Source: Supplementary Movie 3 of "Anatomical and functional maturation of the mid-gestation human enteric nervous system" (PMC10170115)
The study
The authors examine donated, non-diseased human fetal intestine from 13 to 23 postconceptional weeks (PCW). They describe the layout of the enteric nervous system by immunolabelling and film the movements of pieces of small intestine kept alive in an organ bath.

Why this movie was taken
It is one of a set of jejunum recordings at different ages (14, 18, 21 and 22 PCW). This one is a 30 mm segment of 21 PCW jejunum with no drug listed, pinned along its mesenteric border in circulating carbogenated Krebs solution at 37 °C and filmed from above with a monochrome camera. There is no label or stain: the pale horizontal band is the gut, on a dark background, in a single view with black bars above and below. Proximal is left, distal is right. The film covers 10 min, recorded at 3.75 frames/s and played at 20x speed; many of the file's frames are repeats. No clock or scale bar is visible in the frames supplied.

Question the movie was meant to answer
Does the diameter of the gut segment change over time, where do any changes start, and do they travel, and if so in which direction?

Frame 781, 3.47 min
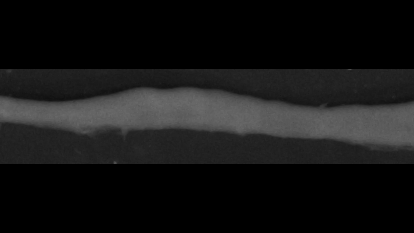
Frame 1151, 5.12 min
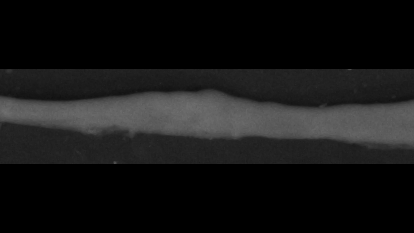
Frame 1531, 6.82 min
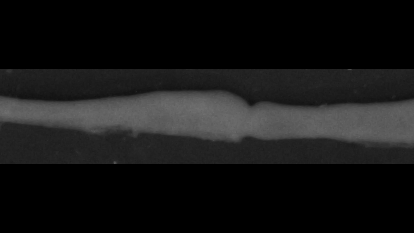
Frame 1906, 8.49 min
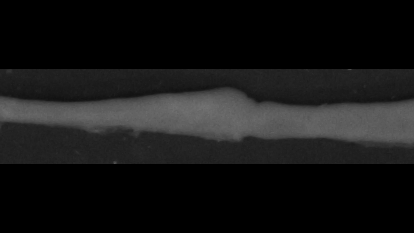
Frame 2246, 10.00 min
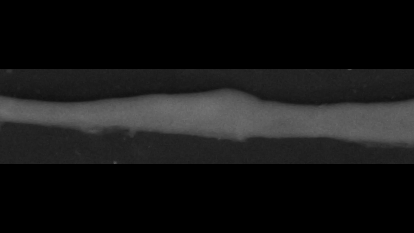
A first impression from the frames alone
A burst of rings at the background beat rate whose site migrates distally, slows and stops, like a miniature migrating activity front. Seen: a two-sided pinch is present on the distal crest at 4.86 min, near the distal mesenteric remnant at 6.0-6.3 min, and beyond it by 6.57-7.43 min. It then holds its place and fades by 9.6-9.7 min. The advance slows: most of the distance is covered before 6 min, less from 6.0 to 6.6, and little after 7.1. The earlier notes count about one pinch every 7 s, the same as the background beat. Known: in the mature gut, the active phase of the migrating motor complex is a bout of contractions at slow-wave frequency whose active site moves much more slowly than each slow wave. Inference: the beat may run continuously while a slow permissive zone (tone, excitatory drive or local disinhibition) moves along the wall and turns beats into rings. Such an immature front at 21 PCW would be notable. One event cannot establish that it recurs or is neural.

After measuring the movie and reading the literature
Rhythmic gut pinches shift onward, then stall
In one piece of 21-week human fetal gut, a pinch repeats about eight times a minute, close to the tissue's existing beat, while the pinched spot moves roughly 6 mm towards the tail end, slows and then wavers in place; the paper already plots the moving pinch but does not describe its beat-by-beat make-up.

Two needed tests cannot be run here: nerve block on this same segment, and recurrence in a longer recording. What follows is one event in one piece of gut.

The segment has a beat of about eight per minute from the start of the film, seen mainly as lengthwise and up-down wall movement. At about 4.5 min a narrow pinch appears and repeats at close to that rate: 36 of 41 intervals are 6.4-8.5 s. The first reader was right that its site moves distally. All 21 ring-to-ring steps up to 7.5 min are distal, about 5.7 mm in the image and 6.3 mm after correcting for wall tags, slowing from about 3 to 1 mm/min.

The description needs changes. The burst is interrupted: four rings, about four beats without a clear ring, then resumption farther on. The site does not simply hold: after 7.5 min, 9 of 20 steps are distal, 6 proximal and 5 zero, and one beat makes a clearly separate proximal notch. The backward fit rests mainly on three beats. Each ring hardly travels, so the advance is mainly recruitment of new positions. Strict phase-locking to the background was marginal in one window and weaker later.

The wall between two tags shortens by about 15%, beginning before the first ring, and gut upstream of the final site widens. A bulge precedes the early rings but later lies behind them.

The best reading, at under even odds, is a continuous beat with a slow permissive zone moving over it. The zone and its neural origin are inferred. A distal multi-beat bout occurs in 2 of 2 jejunum films at 21-22 weeks, but the older one has an irregular rate and travelling waves, so beat-matched standing rings are not repeated. In 21-week duodenum 4 of 7 linked trains drift proximally, and 18-week sites drift both ways. The paper's 22-week duodenum map shows stepping rings replaced by ripples in TTX, a point in favour from other tissue. A stretch-following ring and a wandering myogenic site remain serious rivals. "Miniature migrating front" goes beyond the data.

The source paper plots this event as its main 21-week example and reports distal propagation; its map even shows the separate beats. What I did not find in the text is the beat-by-beat make-up, the pause or the late backward beats. Beat-rate contractions grouped by nerves are known in adult mouse and nerve-dependent modulation in late fetal mouse. This is a modest refinement of a published event.

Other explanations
(1) Stretch-following myogenic or reflex ring, about 32%: a bulge precedes the first rings (x about 185, 4.2-4.5 min) and the resumed rings (x 210-230, 5.0-5.3 min), and the site stalls where the wide zone meets the narrower gut. Against: after 6 min the bulge lies behind the ring. A reflex loop would also be neural.
(2) Wandering excitation site of myogenic tissue, about 20%: simulated and chick wave origins drift without nerves; drift both ways is common at 18 PCW; the late stall and backward beats here fit. Against: 21 of 21 early steps are one-way, and the ring is solitary rather than a two-way source.
(3) Wall sliding or camera artefact, under 3%: tags move far less than the site, and those nearest it partly move the other way.
(4) Literal adult phase III front in miniature, under 10% (overlaps the main reading): would need propagating beats, recurrence and neural dependence here.

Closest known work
Nearest: PMC10170115 (opened), the source, plots the same event as a distally propagating contraction. Left as new: the beat-by-beat make-up, gap, wall-corrected slowing and late backward beats.
PMC7817771 (opened, passages): adult mouse intestine; slow-wave-rate contractions grouped by nerves into about one-minute clusters that TTX abolishes; it cites activity fronts of 1-7 cm/min. Same: beat within a slower envelope. Differs: species, age, propagating beats, recurrence shown; it separates clusters from the classical complex.
PMC11363105 (opened, passages): mouse E18.5 duodenum and jejunum alternate high- and low-frequency contraction, abolished by TTX. Same: early neural modulation of circular contractions. Differs: frequency changes, no slowly moving ring. It summarises chick work in which longitudinal contractions trigger a migrating complex.
PMC9465477 (opened): wave-origin sites can drift without nerves; a live rival.
PMC8874353: abstract only. PMC6826228 (chick peristaltic reflex): could not be opened.

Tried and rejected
Wall sliding: rejected by tags. Repeated or spliced frames: no identical kept frames, no 4- or 5-frame pattern. Strict phase-locking: marginal in one window, not claimed. Fast within-beat propagation: not seen, near the resolution limit at 1.07 s sampling. A second gap at 5.35-5.62 min: withdrawn, a weaker dent lies between. Automatic linking failed in the 22 PCW jejunum and largely in 21 PCW duodenum with TTX, so absence of long trains there is not evidence; maps were inspected instead. In the main movie it also tracked a mesenteric tag as a false train. The 22 PCW lower edge touches the frame limit, so only its upper edge was used. Fluid transport: not shown, since shortening also widens the wall.

